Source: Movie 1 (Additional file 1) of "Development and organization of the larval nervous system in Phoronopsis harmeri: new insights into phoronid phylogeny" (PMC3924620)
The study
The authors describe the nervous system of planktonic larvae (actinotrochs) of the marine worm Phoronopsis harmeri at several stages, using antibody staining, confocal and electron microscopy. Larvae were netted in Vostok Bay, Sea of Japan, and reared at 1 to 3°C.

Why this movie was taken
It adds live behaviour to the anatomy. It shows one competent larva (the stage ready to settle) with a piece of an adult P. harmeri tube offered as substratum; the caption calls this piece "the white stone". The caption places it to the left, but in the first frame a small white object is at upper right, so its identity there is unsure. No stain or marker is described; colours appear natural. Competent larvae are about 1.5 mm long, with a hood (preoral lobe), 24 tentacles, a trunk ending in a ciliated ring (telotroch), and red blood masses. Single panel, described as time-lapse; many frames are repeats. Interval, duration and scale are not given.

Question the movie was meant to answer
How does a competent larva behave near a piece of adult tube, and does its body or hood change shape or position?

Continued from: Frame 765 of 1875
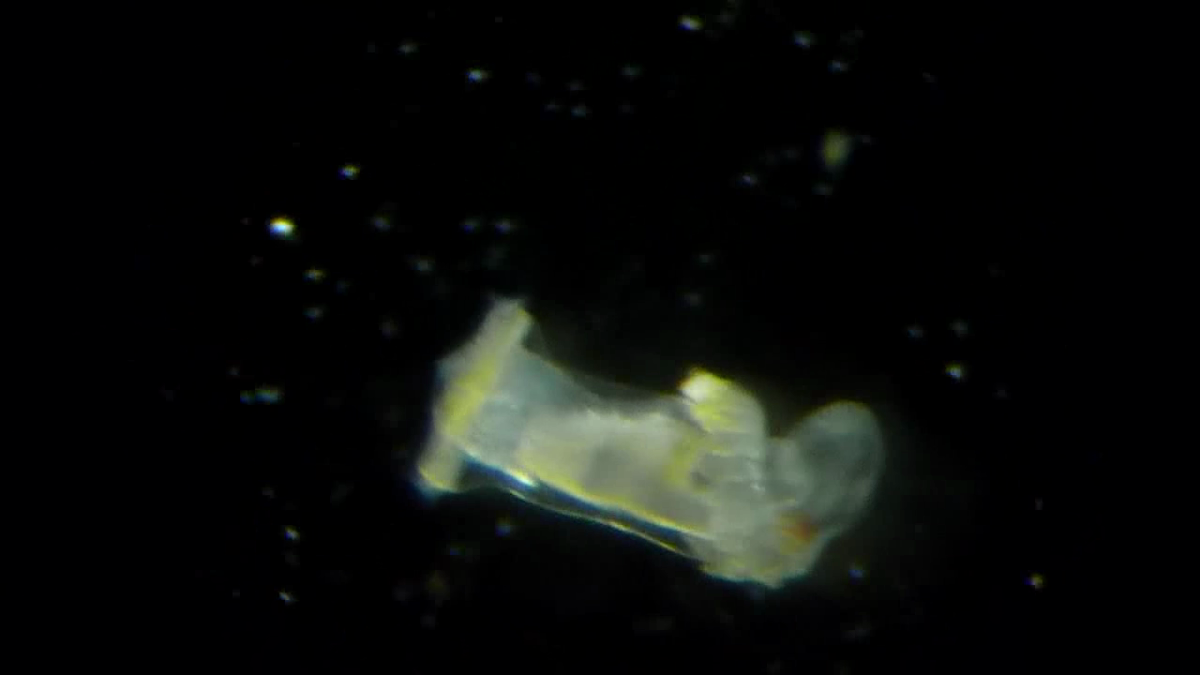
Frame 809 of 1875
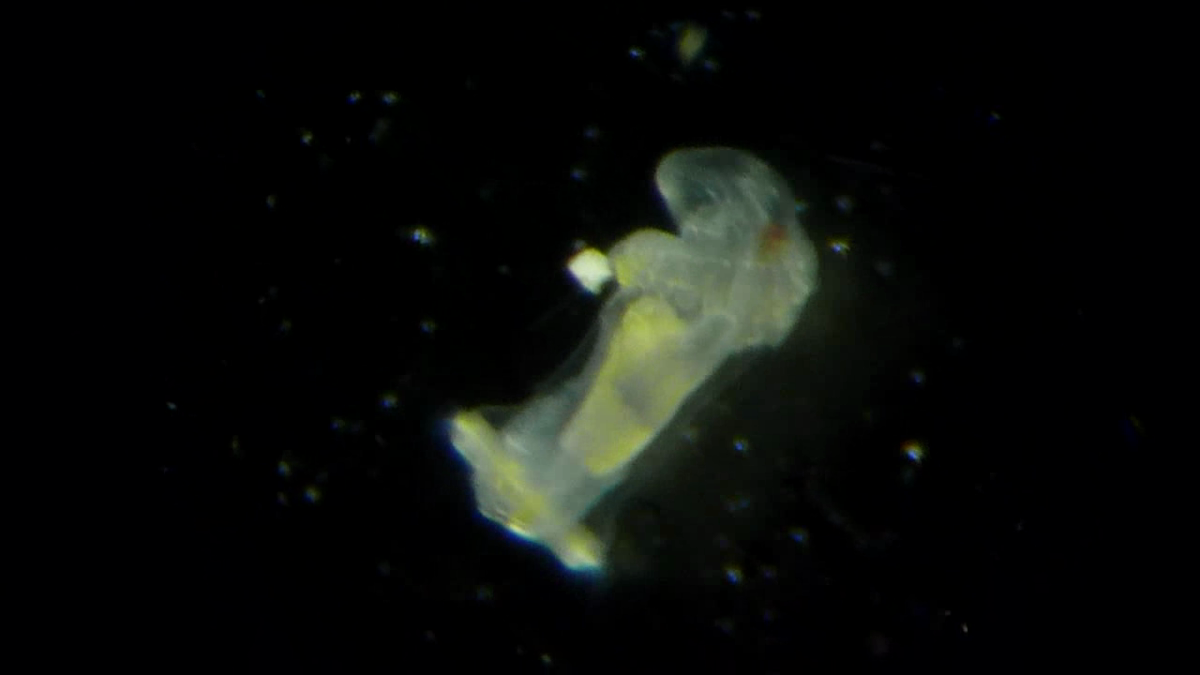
The larva pivots about 70 degrees toward its ventral side, with the pale object close to its tentacle tips throughout. The object keeps its place among nearby particles as the whole field shifts, so it is no longer being carried along. Instead, the telotroch and head swing around a region near the tentacles, probably driven by uneven ciliary thrust. The tips overlap the object at first, then it comes fully clear and sits at their edge. The carrying has therefore ended in release or resting contact, although whether the tips still touch it cannot be told.

The emerged object resembles the one the larva met earlier, and now lies about half a body length from where that one started. That supports transport by the tentacles rather than swallowing or loss in the water.

Tentacles could sense or gather particles here, but staying close may simply follow from circling in place. The hood remains roughly perpendicular to the trunk, which stays extended with the telotroch nearly square to it. The narrower dorsal gap probably reflects slight roll. No metasomal sac has everted, so proximity has not visibly triggered metamorphosis.

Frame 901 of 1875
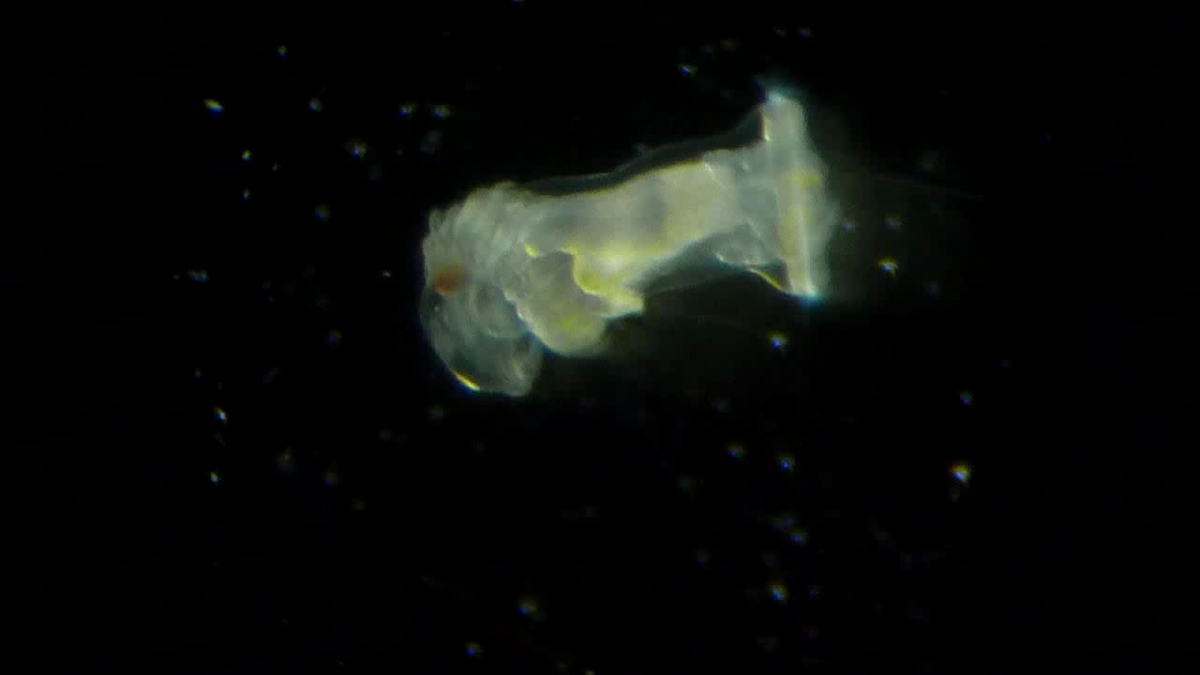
The larva pivots through about 150 degrees toward its ventral side, and its tentacle tips stay beside the pale object throughout, so it is turning around the object rather than just passing it. The object shifts only slightly relative to nearby particles. It goes from lying off the tips to being partly covered, tucked between tentacles and ventral trunk wall. This makes contact more likely than in my last note. The larva could be holding or probing with its tentacles, and sensory cells there could detect tube chemistry, but a shared turning centre or overlap in depth remains possible.

Telotroch cilia probably still drive the pivot, because the trunk stays extended and the ring nearly square to it. A partial roll brings the tentacle row and ring edge into view. The hood ends closer to the tentacles; muscles may have lowered it, though roll could contribute. No metasomal sac has everted, so even if this is exploration, metamorphosis has not visibly begun.

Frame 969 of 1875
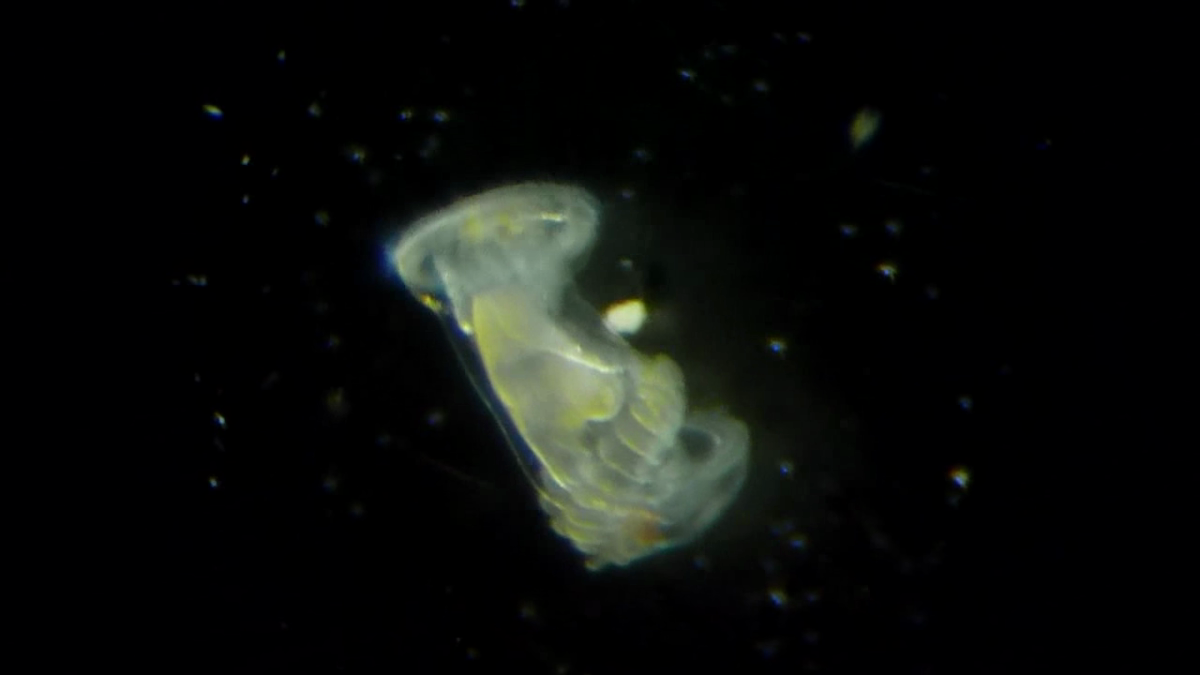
The larva pivots roughly 100 degrees farther toward its ventral side and advances headfirst along the pale object, so it is probably not holding it with its tentacles. The object keeps its place among nearby particles but passes from the tentacle tips to the ventral trunk, emerging beside the wall. This weakens the grip suggested in my last note; the wall may still touch the object, or only overlap it in depth.

Telotroch cilia probably drive the pivot. The loose fleck emerges behind the ring and drifts rearward, quickly then slowly as the ring swings away, as expected of their wake. Late in the turn, the ventral trunk curves inward between telotroch and tentacles, with a bright crease along it, suggesting mild ventral muscle shortening. It comes near the object, but similar bends occurred without it.

The hood now encloses a dark space in front of the tentacles, though the tentacles' changed aspect points to roll, so lifting is not established. No metasomal sac has everted.

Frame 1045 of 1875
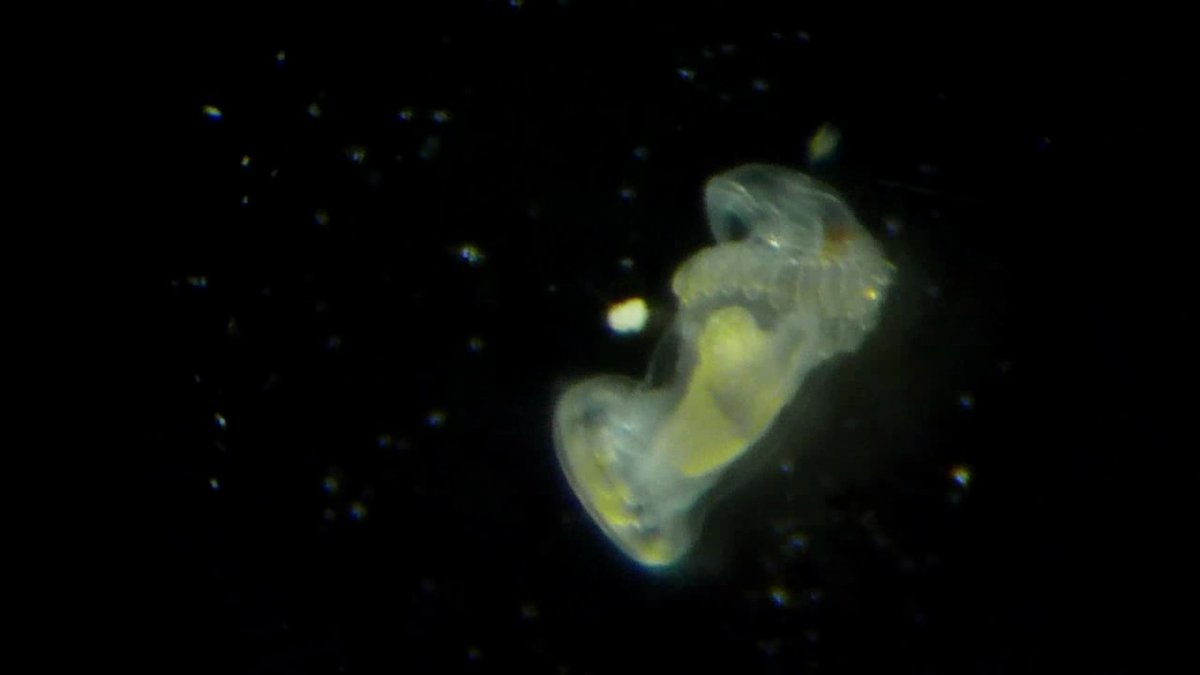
The larva unfolds and then flexes again while pivoting about 110 degrees toward its ventral side, another brief bout of trunk bending laid over ciliary swimming. The ventral crease opens first: the wall becomes a thin, transparent sheet spanning from telotroch to tentacles, and the ring stands nearly square to the trunk. Ventral muscles have probably relaxed, letting coelomic pressure restore length. Later the wall sinks inward and telotroch and tentacles tilt toward each other, suggesting renewed ventral shortening.

The pale object stays put among its neighbours. The extended wall runs just beside it, then a clear gap opens as the body moves away, so the larva was not holding it, and bending deepens without lasting contact. A larger fleck ahead drifts toward the approaching hood, perhaps drawn by the larva's own swimming or feeding currents.

The tentacles come into view as a band across the body, indicating roll, while the hood stays arched without clear lifting. No metasomal sac has everted.

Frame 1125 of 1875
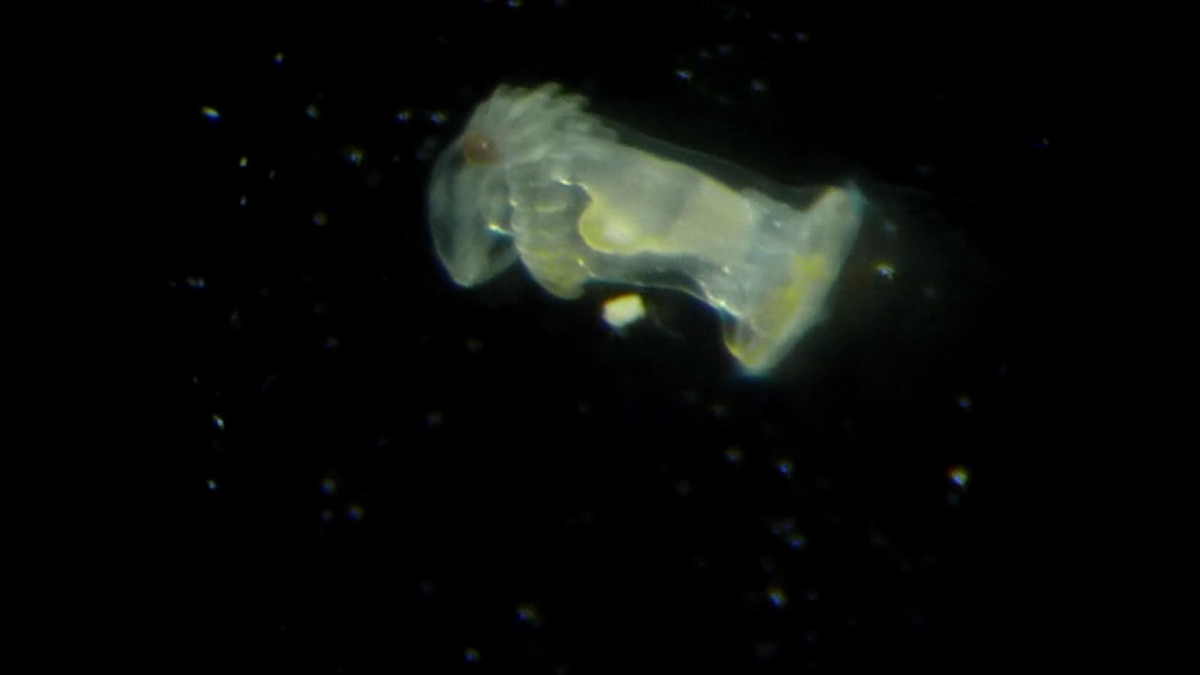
The larva relaxes its trunk while pivoting about 110 degrees toward its ventral side, keeping the pale object in the concavity between tentacles and telotroch. The telotroch swings back nearly square to the trunk about a third of the way through, and the ventral wall is drawn into a taut sheet. By the end that wall dips slightly and creases near the ring, perhaps as ventral muscles begin another mild contraction. The turn continues either way, again pointing to ciliary steering.

The fleck ahead of the hood was not captured: the head passes it, and it drifts along the dorsal side until the telotroch covers it. This weakens my suggestion of feeding currents and better fits water drawn rearward by the ring. A fine strand beside the pale object swings to point toward the telotroch, as such flow could make it do.

The object itself stays put, with a narrow gap to the body, so contact is unproven. The hood remains arched; tentacles and stomach change aspect through roll. No metasomal sac has everted.

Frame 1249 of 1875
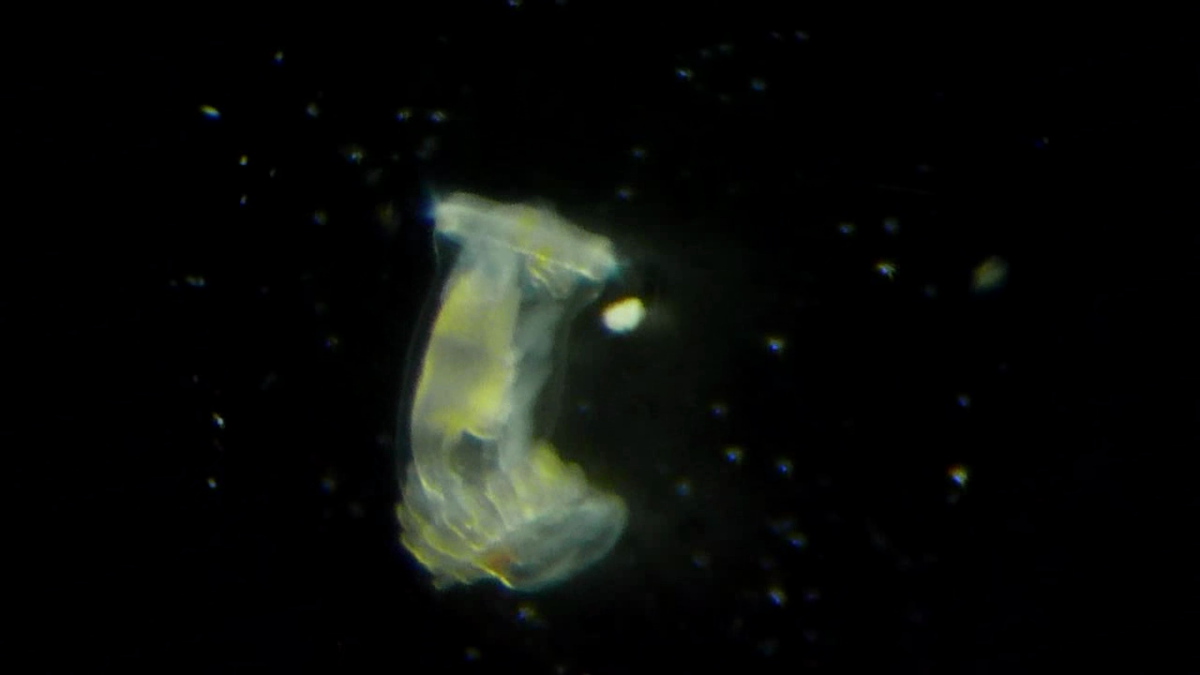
The larva turns about another 105 degrees toward its ventral side and swims headfirst away from the pale object, which stays put. The object passes from beside the tentacles to just off the ventral rim of the telotroch, with a clear gap along the trunk, so proximity does not stop the swimming or lead to a hold.

The mild crease near the ring smooths out early, so the contraction I suggested last time did not develop; the turn continues with the telotroch nearly square to the rear trunk. The fleck hidden by the ring emerges behind it and drifts rearward, slowing as the ring moves away, which strengthens the case for a ciliary wake.

As the larva rolls slightly, a pale, folded strand becomes visible between stomach and ventral wall. Its position suggests the metasomal sac, still inside the trunk, although folded wall tissue is possible. The hood-tentacle gap closes late, through hood lowering, roll, or both.

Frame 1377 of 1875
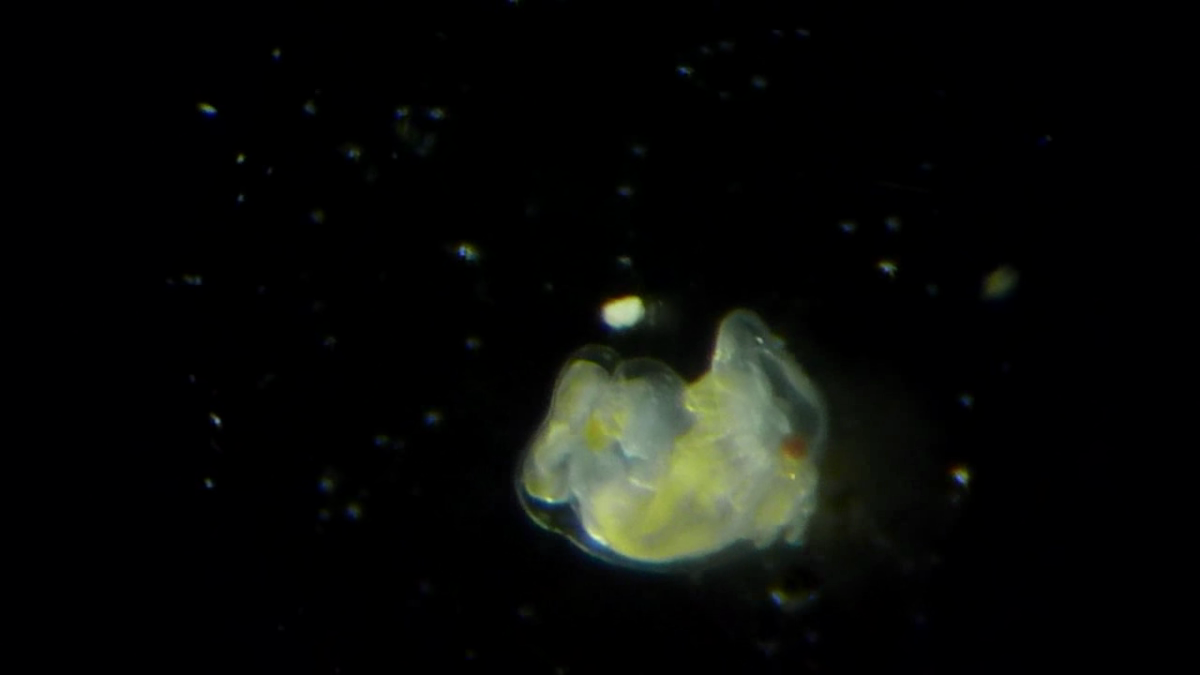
The larva contracts far more strongly than in any earlier bend, drawing its trunk into a compact, curled body and buckling the telotroch itself. This resembles the known first step of metamorphosis in this species, a great contraction of the trunk retractors and hood depressors, with an epidermal constrictor pulling the telotroch inward (PMC3658900). Here the whole larva, hood included, ends about 30 percent shorter than when fully extended, less than the two- to threefold shortening reported there.

Shortening begins while a narrow gap still separates the rim from the pale object. The rim then reaches it, and tufts of telotroch cilia stand out, perhaps because their beat has slowed. As the ring folds into lobes, the rear pulls away and the object stays put. Touch could have strengthened the contraction, but a trigger is unproven.

Displaced coelomic fluid would explain the clear, bulging wall around the folded ring. The pale strand beside the stomach thickens into a rounded mass, as a packed metasomal sac would when compressed; it stays inside the wall. The head still swings ventrally, by roughly 90 degrees, with the hood close over the tentacles. No eversion is visible, so this could still be reversible.

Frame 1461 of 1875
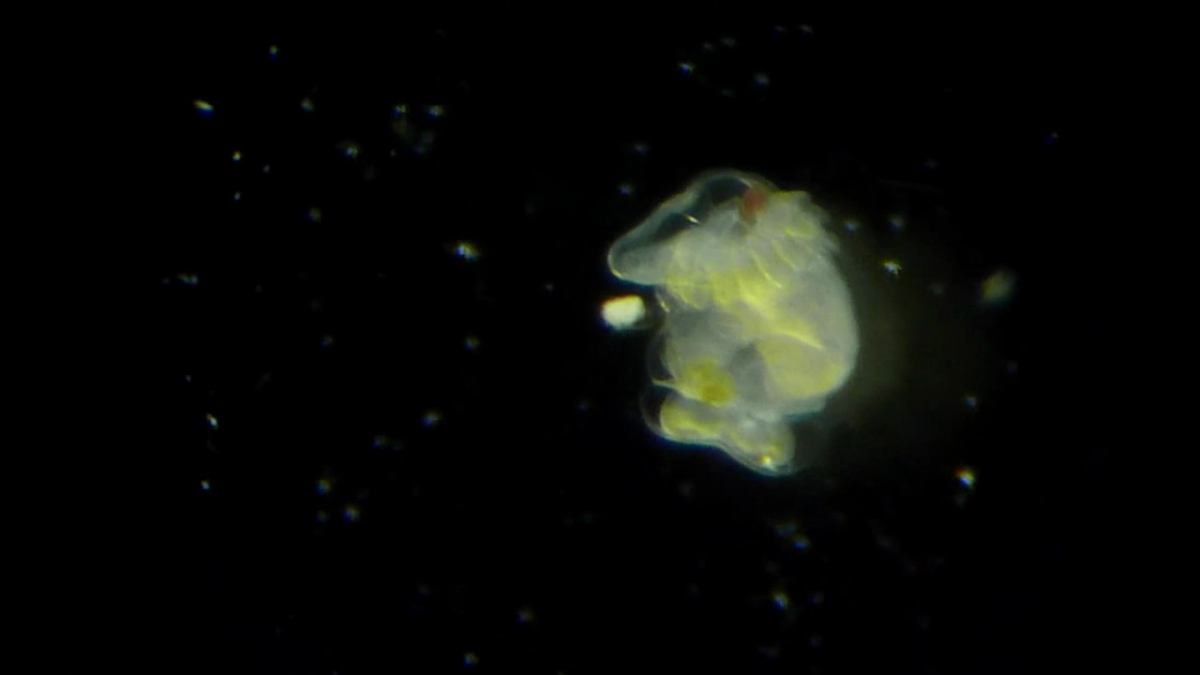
The larva holds its strong contraction instead of springing back, which sets it apart from most earlier bends, and it still pivots about 90 degrees toward its ventral side. The telotroch stays folded into lobes, and a stiff point between them fits bundled cilia. Continued turning suggests that some ring cilia still beat, perhaps aided by tentacle cilia.

The contraction is also redistributed. The clear bulge along the rear dorsal wall shrinks, the wall comes to lie close over the stomach, and a notch deepens just ahead of the ring. Muscles there are probably tightening and pushing coelomic fluid elsewhere, though roll, seen in the changed view of the tentacles, adds to the effect. The greyish mass between stomach and ring, probably the metasomal sac, stays inside.

The hood swings around until its margin lies beside the pale object, which stays put near the tentacle tips. Touch is possible, but the contraction came first, and the hood's sweep largely follows the body's rotation, so a distinct hood response is not shown.

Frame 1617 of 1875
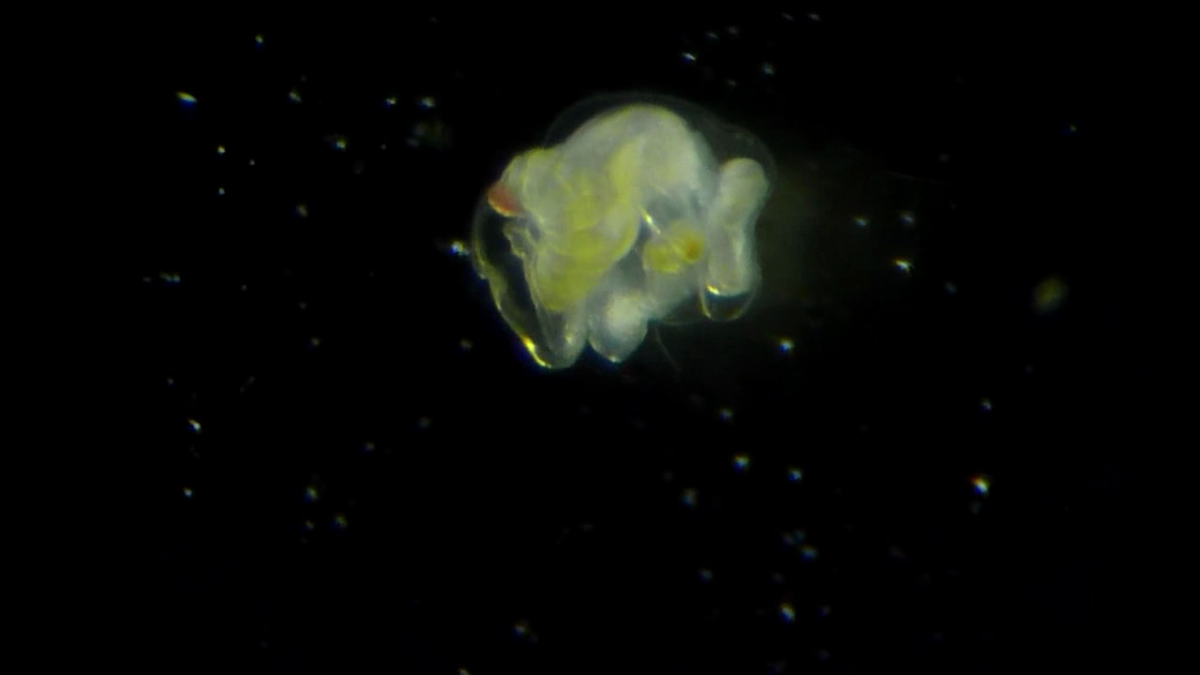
The larva stays contracted while pivoting roughly 90 degrees toward its ventral side, and its body passes over the pale object. The object keeps nearly the same place among the particles, so the whitish mass now showing through a translucent lobe between hood and telotroch is most simply the object overlapped by the larva, not an everted metasomal sac. The lobe itself could be ventral wall, gathered tentacles or the first protruding part of the sac, whose opening lies ventrally beneath the tentacles in this species (PMC4618516). Its rounded outline around the object makes contact plausible, but one may simply lie above the other.

Coelomic fluid is probably shifting again: the thin dorsal wall, pressed close over the stomach before, lifts away as a clear dome. The telotroch remains folded and the trunk does not lengthen, so this is not full relaxation. Continued, slower rotation suggests that some cilia still drive it.

The hood turns with the body at roughly the same angle, but its wall becomes wrinkled and glints along its margin, perhaps through its own muscles or lost fluid pressure. Distinct lifting is not shown, and eversion is not established.

